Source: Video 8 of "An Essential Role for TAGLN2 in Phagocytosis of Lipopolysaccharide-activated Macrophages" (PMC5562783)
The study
The authors ask what TAGLN2 (transgelin-2, 22 kDa) does in macrophages, using normal and TAGLN2-deficient mouse macrophages and the mouse macrophage-like line RAW 264.7, with assays of the actin cytoskeleton, cell-edge activity and uptake of particles.

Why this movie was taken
To view TAGLN2 and actin together in live cells. RAW 264.7 cells were transfected with GFP-tagged TAGLN2 (green) and LifeAct, a red-tagged F-actin marker, and treated with 100 nM PMA, a protein kinase C activator. Confocal images were taken every 30 s for 10 min; no clock or scale bar is visible in the frames supplied. The first frame has four labelled panels: DIC (top left), TAGLN2 (top right), LifeAct (bottom left) and Merged (bottom right; yellow means green and red overlap). The last has two larger panels, DIC and Merged, so the file seems to hold more than one sequence. A round object in the last frame is not identified by the labels; another movie of the paper used beads, so the match is not fully certain.

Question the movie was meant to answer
Where is TAGLN2 in the living cell relative to F-actin, and how do the two distributions compare over time under PMA?

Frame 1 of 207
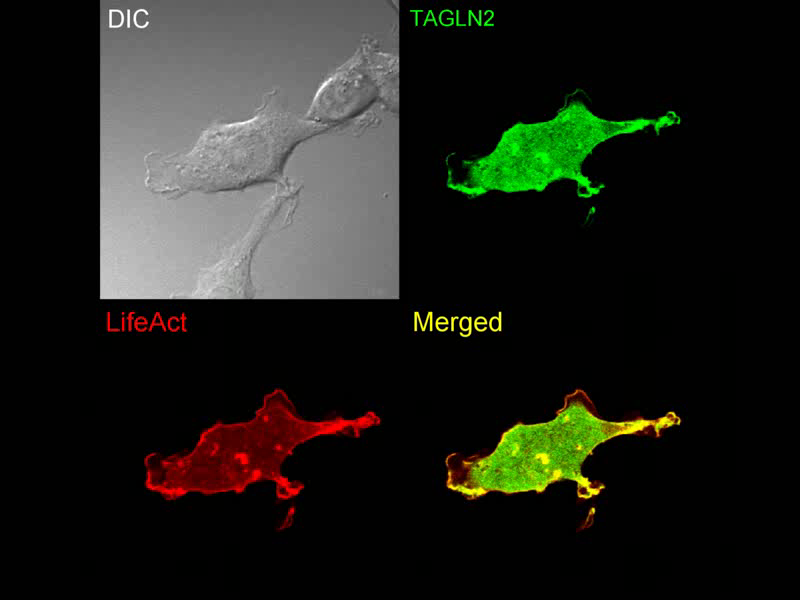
A macrophage moves and engulfs by continually building and dismantling actin filaments under its membrane, pushing out sheet-like ruffles that can fold back into cups. TAGLN2 binds the sides of these filaments; its calponin-homology domain alone is not enough in vitro, and an actin-binding motif with the C-terminal calponin-like repeat is also needed. It is reported to protect filaments from cofilin and to block Arp2/3 branching (PMC8060441). PMA mimics diacylglycerol and activates protein kinase C, which in macrophages typically drives spreading and ruffling. The experiment asks whether TAGLN2 follows F-actin as the edge remodels.

The central RAW 264.7 cell is already polarised and well spread, with a ruffled lamella at one end, a thin process reaching a neighbour at the other, and shorter side protrusions. The touching cells show in DIC but lack clear fluorescence, so they probably express little of either construct. LifeAct marks a cortical rim, the ruffles, the process and several patches in the cell body, perhaps podosomes or dorsal ruffles. TAGLN2 joins it at most of these sites but also fills the cytoplasm, suggesting an actin-bound pool alongside a large soluble one, although overexpression could inflate the latter. The match is incomplete: LifeAct outweighs TAGLN2 in the upper ruffle and parts of the lamella, possibly where actin is newest. One frame cannot show what PMA has changed.

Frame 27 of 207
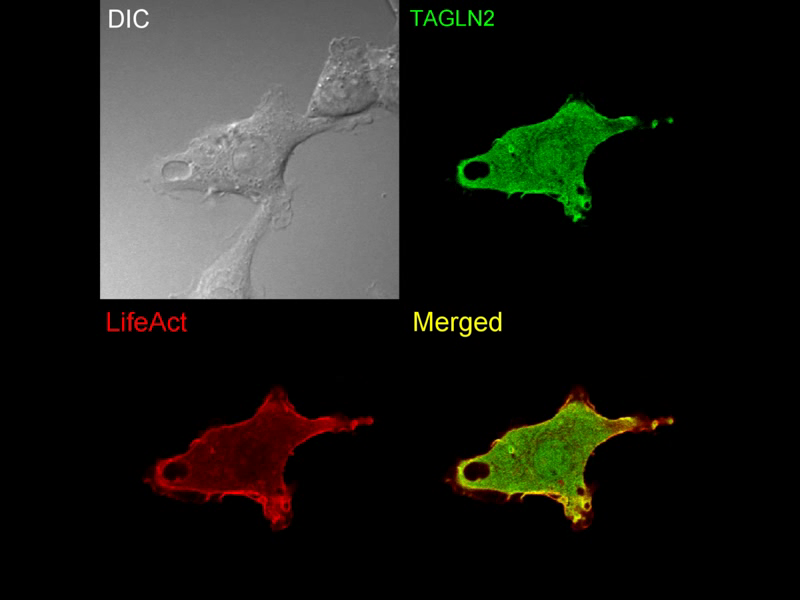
The macrophage is turning its leading lamella into what is probably a large macropinosome, a fluid-filled vacuole. Over about six minutes the thin ruffle rim closes into an angular frame around a space with little signal, then contracts and smooths into an oval, still with one shallow dent. This fits membrane tension smoothing a cup as it closes, and no particle was there to be engulfed, although a single optical plane cannot prove sealing. PMA induces macropinocytosis in macrophages, and this requires protein kinase C (PMC4310286).

F-actin leads: LifeAct in the front wall is already over twice the cytoplasmic level at the start and peaks within the first one to two minutes, whereas TAGLN2 climbs from no enrichment to about 1.4-1.7 times the cytoplasm. TAGLN2 therefore seems to load onto a wall that actin has already built. Both mark smaller rings in the lower protrusion, and the outermost fringes remain richer in LifeAct.

The cell-body actin patches shrink steadily relative to the cytoplasm, so they are probably disassembling rather than only bleaching. The distal process thins gradually in LifeAct; its final break into TAGLN2 spots comes in one step, together with a sharper nucleus, so a focus shift probably contributes there.

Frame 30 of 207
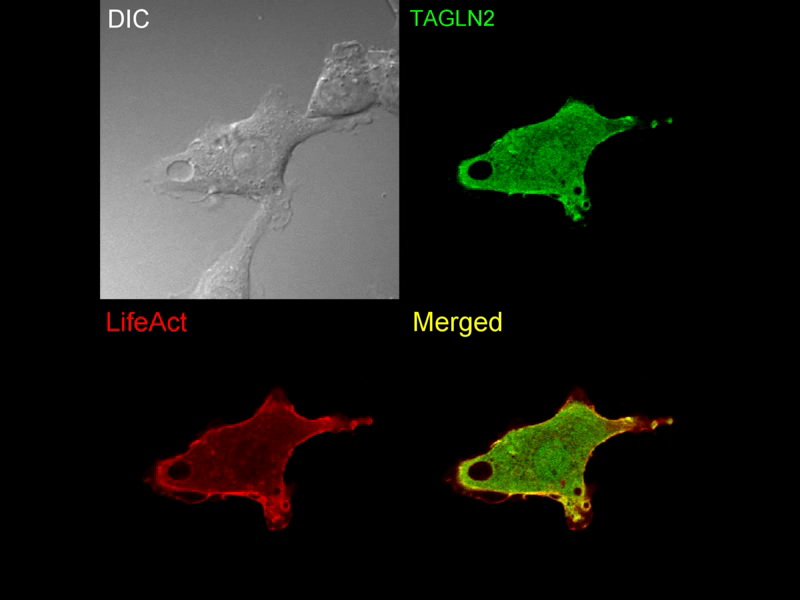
The macropinosome is probably relaxing into a sealed vacuole: within one 30-second step the large cavity loses its inward dent and becomes a smooth oval, its length falling from about 1.5 to 1.25 times its width, and more cytoplasm now separates it from the leading edge. It is not yet a circle. That smoothing is what a fluid-filled compartment does once membrane tension, rather than a protruding actin rim, sets its shape, so it strengthens the earlier reading without proving closure.

TAGLN2 on the leading side of the cavity spreads into a broader cytoplasmic band that is still brighter than the cell body, while on the rear side it falls almost to the cytoplasmic level; LifeAct also drops around the cavity. The coat is therefore thinning unevenly. In the lower protrusion, one small vacuole has little ring in either channel while its neighbour keeps a ring in both, so the vacuoles may be at different stages of actin shedding.

Along the cell's lower margin, a thin LifeAct-positive fold bows outward with TAGLN2 barely detectable. TAGLN2 may be sparse on fresh protrusions, but the TAGLN2 signal of the whole cell has also fallen by about a third since the start, probably by bleaching, so a weak signal could be missed.

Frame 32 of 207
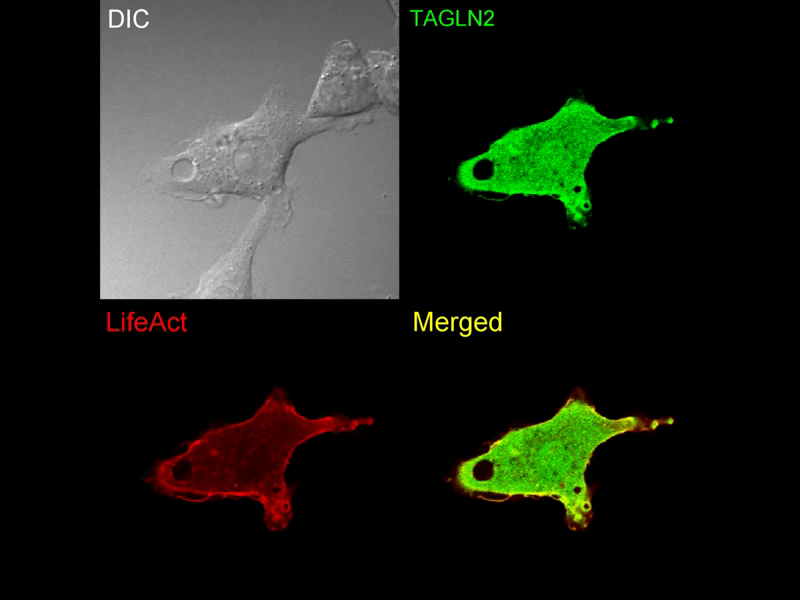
The macropinosome candidate keeps settling into the cell body: over 30 seconds the cavity goes from an oval to nearly circular while its section area stays almost the same, and the band of cytoplasm between it and the leading edge widens. This fits a vacuole of roughly constant volume that has been internalised and is being drawn inward. TAGLN2 around it is now continuous with the cytoplasm, with little distinct coat, whereas the small vacuole in the lower protrusion keeps its ring of both proteins, so coat loss looks vacuole-specific.

TAGLN2 brightens by about half across the whole cell in this single step, nuclear region included, while LifeAct and DIC do not change. So sudden and uniform a jump is almost certainly a change of illumination or detection, not synthesis or recruitment. It does bring TAGLN2 along the thin fold beneath the cell clearly into view, so the fold carries some. LifeAct still extends beyond TAGLN2 at the outermost fringes, so TAGLN2 may be sparse there rather than absent.

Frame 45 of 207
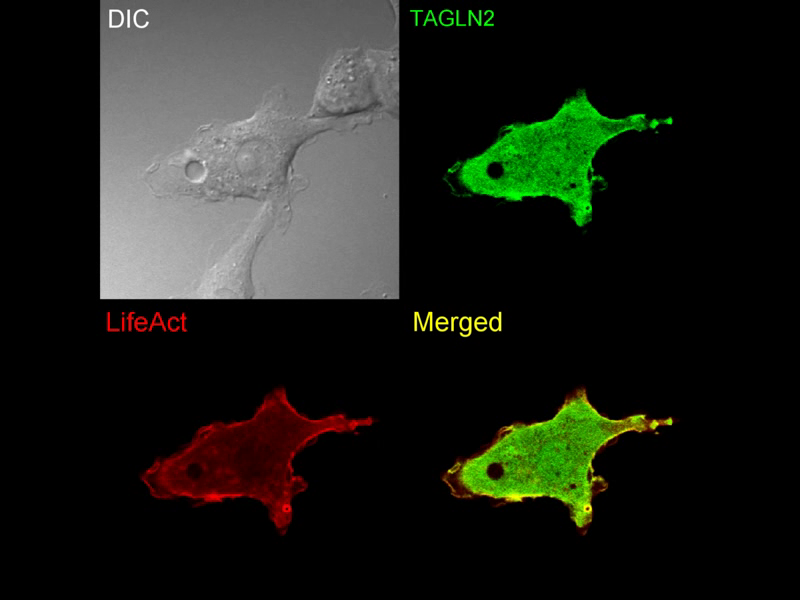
The macrophage is ruffling again at its leading end while the probable macropinosome moves inward. A new thin lamella extends ahead of the cell body in DIC; its first detached-looking fragment of signal grows into a small loop, then an angular outline around the tip. Arp2/3-driven branched actin probably powers this advance, with PKC signalling as a plausible trigger. The vacuole behind stays without a distinct coat. Its fluorescence-free section narrows by about a fifth, but its DIC outline by less than a tenth, so a shift relative to the confocal plane explains most of the apparent shrinkage; only modest fluid loss is left to consider.

TAGLN2 marks the new rim with LifeAct, while the sheet behind it holds little TAGLN2. That contrast favours association with rim actin over simple cytoplasmic filling, although an upright fold would also look brighter. At the crest, TAGLN2 is weakest when the fragment first appears and then rises over about a minute even where LifeAct is equally bright, so a short delay behind new actin is likely.

The lower fold collapses onto the cortex, leaving a patch rich in both proteins, and a new looped ruffle rises beside the lower protrusion. There, one small vacuole still keeps its doubly labelled ring, so its actin coat is longer-lived.

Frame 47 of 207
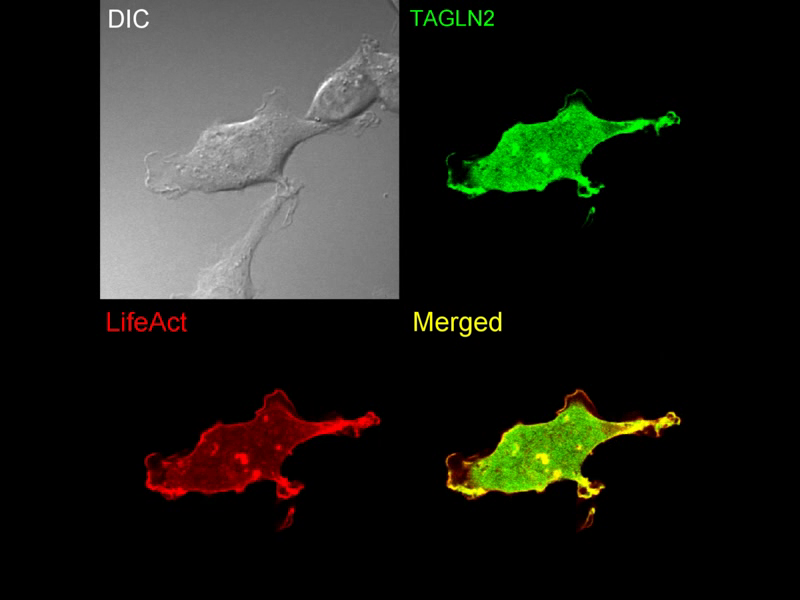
The macrophage has probably not changed this abruptly. The sequence appears to have restarted, returning the cell to its opening state. The large vacuole and the small doubly labelled one vanish together, the actin patches return to the cell body, and the untransfected neighbour above also changes shape at once. Vacuole collapse or exocytosis would not reset all of these within two frames, and the state matches the first note.

The file showed 21 distinct images before this reset, each held for about two frames, which at one image every 30 s is the full 10 minutes under PMA. The cell begins with an open, thin leading ruffle and TAGLN2-positive F-actin patches; it ends with a cytoplasm-filled front, a rounded probable macropinosome and almost no patches. LifeAct in the cytoplasm is also about a third dimmer at the end, probably from bleaching, so the patches are best judged against their surroundings, where they still disappear. TAGLN2 concentrates in those patches with LifeAct, supporting an actin-bound pool. It also traces the upper ruffle's rim, though LifeAct dominates there, so TAGLN2 is sparse on that thin protrusion rather than absent.

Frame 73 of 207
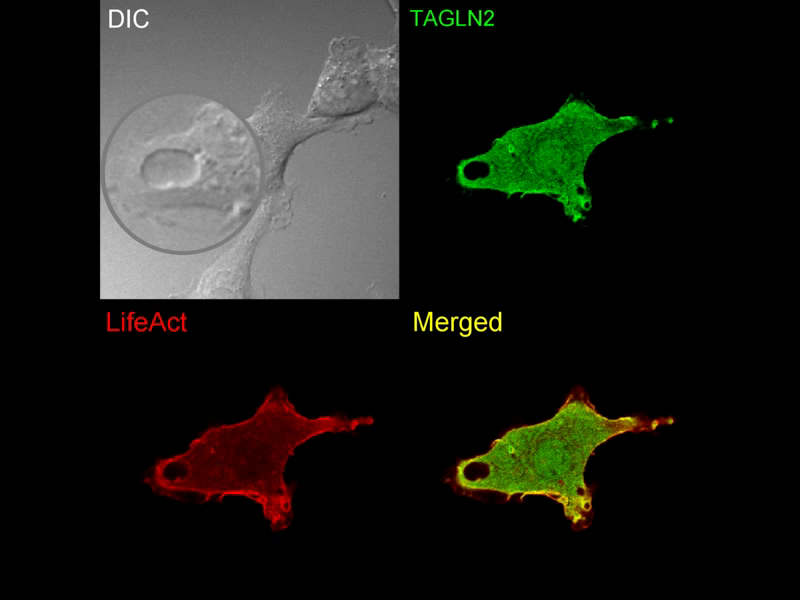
The macrophage is shown forming the same probable macropinosome again. Its edge passes through the same shapes as before and the neighbours match, so this is a replay, not independent evidence of a second event, and it confirms the restart.

The replay clarifies the order. The open leading ruffle first closes into a continuous rim and its interior clears. LifeAct in the front wall is strongest within the first one to two minutes and then slowly declines, whereas TAGLN2 keeps building up there relative to the cytoplasm. Only then does the cavity lose its corners. TAGLN2 is therefore loaded onto a pre-existing actin wall before rounding, which suits a role in stabilising the cup, though co-localisation cannot show function. The added magnified DIC inset shows a smooth, sharply bounded cavity without an obvious particle, favouring fluid uptake; sealing remains unproven.

The cell-body patches fade mostly in the first few minutes, while the wall stays doubly labelled, so actin turnover is local. TAGLN2 also outlines a small ring in the cell body, possibly another vesicle, and small vacuoles in the lower protrusion.

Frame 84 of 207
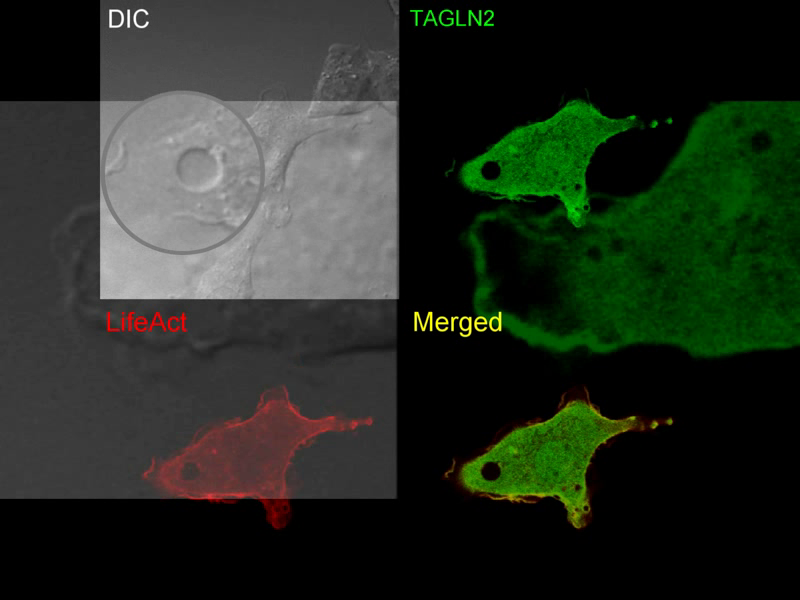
The macrophage's probable macropinosome completes its replayed rounding. The magnified DIC shows the cavity passing from an oval to a nearly perfect, smaller circle deeper in the cytoplasm, most of it early in the interval, as TAGLN2 and LifeAct lose their distinct coat around it. Clearing actin would let membrane tension round the vacuole, and some fluid loss could shrink it. Small granules lie against its inner side, perhaps vesicles meeting it, but no fusion is visible.

The detached-looking TAGLN2- and LifeAct-positive fragment ahead of the front coincides with a curved DIC ridge, so it is probably the crest of a new ruffle whose connecting sheet is too thin or out of focus.

A larger-scale view is fading in, so its appearance is not growth. There, TAGLN2 outlines a lamella edge around a TAGLN2-poor space, beside a TAGLN2-filled cell body with small vacuoles. This resembles the open-ruffle stage, but whether it is the same cell is still unclear.

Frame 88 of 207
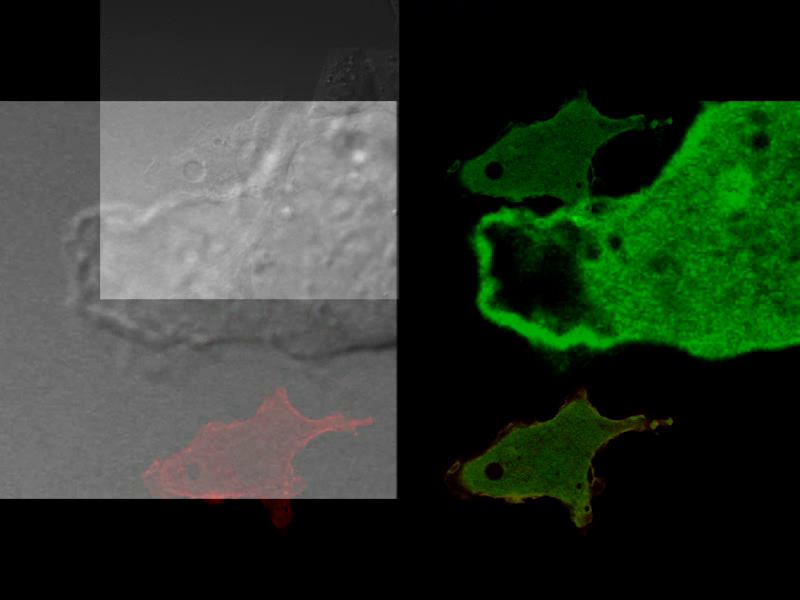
The macrophage in the enlarged view is closing its open leading ruffle into a TAGLN2-lined cup. Along the upper side, two thin, separate TAGLN2 folds give way to one thicker, nearly continuous wall, and the space inside gains a sharper boundary with the cell body. The overall brightening is the fade-in, but that cannot join folds. Ruffle folding or lateral merging, probably driven by actin assembly, would explain the change. It mirrors the earlier cup closure, making this probably the same front enlarged, though still not certain. LifeAct is not evident in this view, so TAGLN2's match to F-actin cannot be tested here, and sealing remains unproven.

The smaller view replays renewed ruffling: the fragment at the tip opens into a loop, and a thin looped ruffle appears beside the lower protrusion. Its fall in both markers is the fade-out, not loss of protein. The macropinosome candidate stays round and uncoated, so renewed edge activity does not restore its coat.

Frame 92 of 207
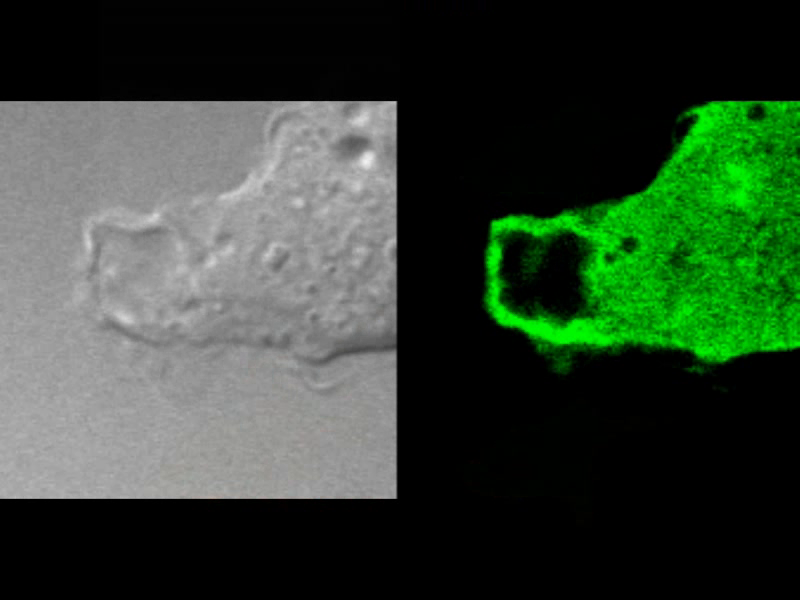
The macrophage is tightening its leading cup into a compact, angular pocket. The front wall draws back toward the cell body in steps and straightens, the lower wall looks thicker, and the diffuse rear edge sharpens until DIC and TAGLN2 both show a box-like space. Inward folding of the ruffle, perhaps aided by actomyosin contraction, could do this. A faint TAGLN2 haze extends into the space from the upper wall, possibly a membrane fold or the cup's floor, so it may still be open or partly divided. The general brightening is still the fade-in, so wall enrichment is best judged against the cytoplasm: TAGLN2 remains stronger in the wall.

New ruffles rise on both flanks. The upper one has a thin TAGLN2 outline, while the lower fold is clear in DIC but almost TAGLN2-free, so ruffles differ in detectable TAGLN2, through thickness, focus or actin content. This angular stage strengthens the match to the earlier cell. Two small vacuoles behind the cup persist.

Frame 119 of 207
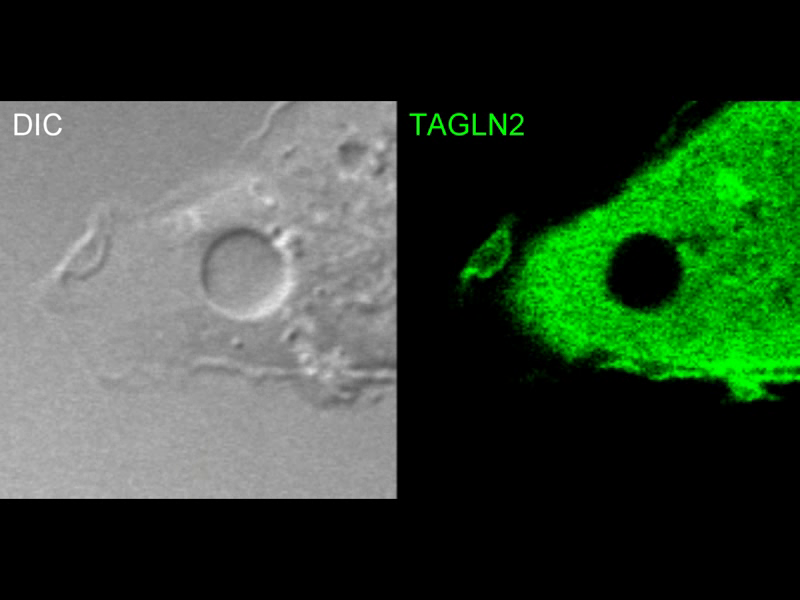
The macrophage converts its angular cup into a round, probably sealed macropinosome. The haze inside clears, the lobed rear wall smooths, and the cavity passes through an oval before becoming nearly circular, sitting deeper behind the edge; its TAGLN2-free section then narrows more than its DIC outline does. The bright TAGLN2 wall meanwhile broadens and blends into the cytoplasm, consistent with coat actin disassembling and tension taking over, though a general brightening midway is a detection change and not part of this.

The small vacuoles behind the cup come to touch its rear as it rounds. In TAGLN2 they become hard to follow, but DIC still shows small vesicles against the rear of the round vacuole at the end, so they are better described as docked beside it; fusion is not shown.

Edge activity never stops: a TAGLN2-positive fold around the front breaks up, another bows out below and collapses onto the cortex, and a new ruffle ahead opens into a loop. This sequence matches the earlier cell, so it is almost certainly the same event enlarged. The thin outer folds do carry TAGLN2 once they have been up for a minute or so.

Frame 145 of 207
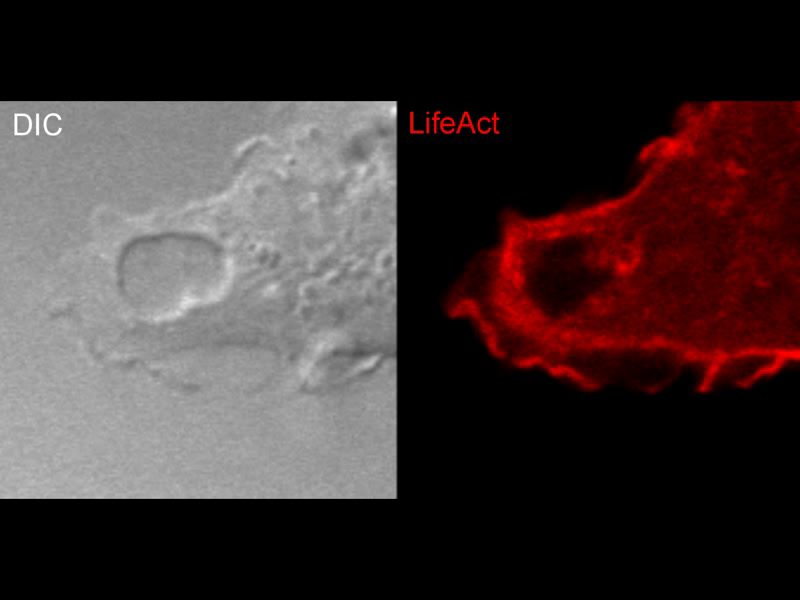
The same macrophage is forming the same cup again, now seen through LifeAct; the apparent return from round vacuole to open ruffle is the dissolve into a replay, not reversal. F-actin builds the cup's walls unevenly: the front and flanks become a strong, continuous band, while the rear begins as fine strands and condenses into bright patches. A faint actin-rich partition crosses the pocket, then clears, supporting the 92 note's idea of a fold or cup floor.

The cavity then becomes smoother in DIC as its front wall broadens and softens, probably early coat disassembly. Meanwhile, a thin fold sweeps around the front and becomes a sharp, wrinkled LifeAct rim, so new actin assembly has probably shifted outward. The rear patch opens into a small ring among the vesicles there, suggesting one carries an actin coat.

LifeAct contrasts more strongly with the cytoplasm than TAGLN2 did, consistent with TAGLN2's large soluble pool. Sealing remains unproven.

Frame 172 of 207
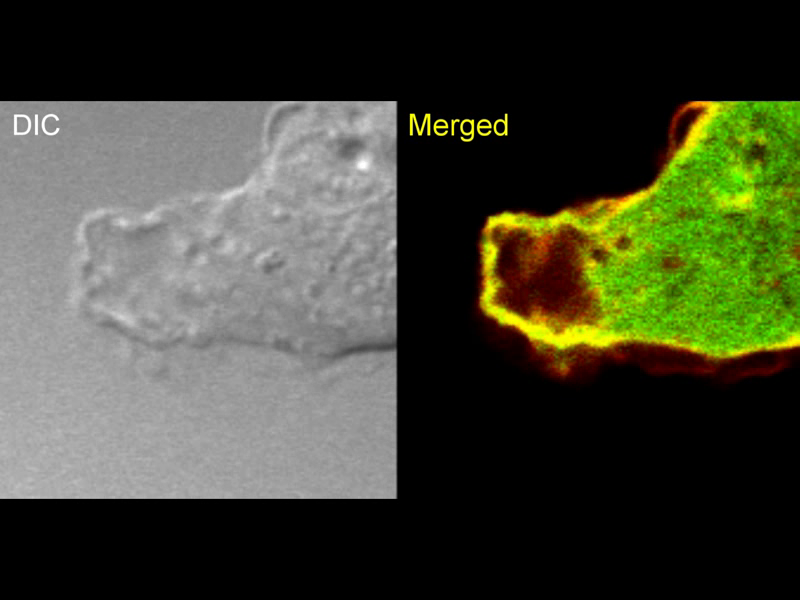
The macrophage's probable macropinosome sheds its actin coat as it rounds, and the merged replay then returns to the cup's beginning. LifeAct breaks from a wall into a few patches along the cavity, then small puncta, while the front band turns diffuse. Most rounding and coat loss happens within about two minutes; afterwards the vacuole moves inward with its DIC outline nearly constant, so the smaller dark section in LifeAct is mostly a change of level and not fluid loss. Actin shifts to the edge: a lower fold collapses into a dense cortical patch, and a new ruffle ahead opens into a loop. DIC still shows small vesicles against the vacuole's rear after the actin ring there disappears, so there is no sign that they have fused with it.

The merged view now allows the comparison missing at 88. TAGLN2 and LifeAct overlap strongly in the thickening cup wall and a cell-body patch, whereas the cup interior and thin outer folds are LifeAct-dominant. TAGLN2 therefore probably favours denser or more established actin, although channel scaling affects the apparent balance and overlap cannot prove binding.

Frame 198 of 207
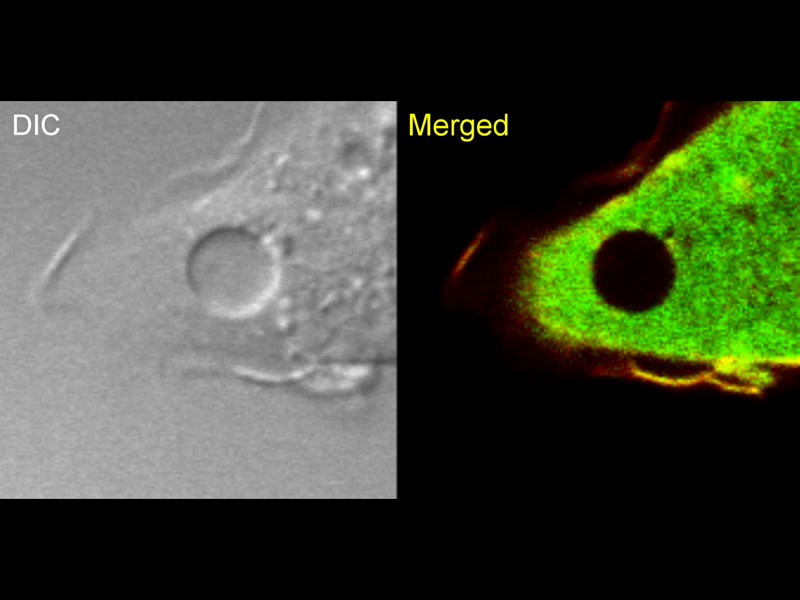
The macrophage's probable macropinosome loses TAGLN2 and F-actin from its wall as it becomes a vacuole, but the two do not run in step. LifeAct in the wall is already at its strongest while the pocket is angular and then declines, whereas TAGLN2 goes on rising for another two to three minutes before it blends into the cytoplasm; a stretch of ordinary cortex keeps a constant ratio over that time, so the wall's actin probably acquires TAGLN2 as it ages. At the rear, a patch rich in both proteins opens into a small ring beside the vesicles, so the coat inferred at 145 also carries TAGLN2. A last LifeAct spot sits on an inward dent, with no matching TAGLN2 peak, and dent and spot go together. The cavity is still oval after that and becomes circular only over the next minute and a half, with LifeAct puncta still on it, so residual actin may indent the membrane but does not by itself keep it out of round. The LifeAct haze inside clears, consistent with loss of a cup floor or fold, but sealing remains unproven. The late TAGLN2 rise is cell-wide, so not recruitment.

Outer folds begin LifeAct-dominant, then gain double-labelled crests; the lower one collapses into a patch rich in both. In the front fold, TAGLN2 at equal LifeAct brightness roughly doubles in about two minutes, so it follows the actin rather than only its density. Faint LifeAct bridges the front and the new ruffle's crest, supporting the thin sheet proposed at 84. This remains one replayed event.

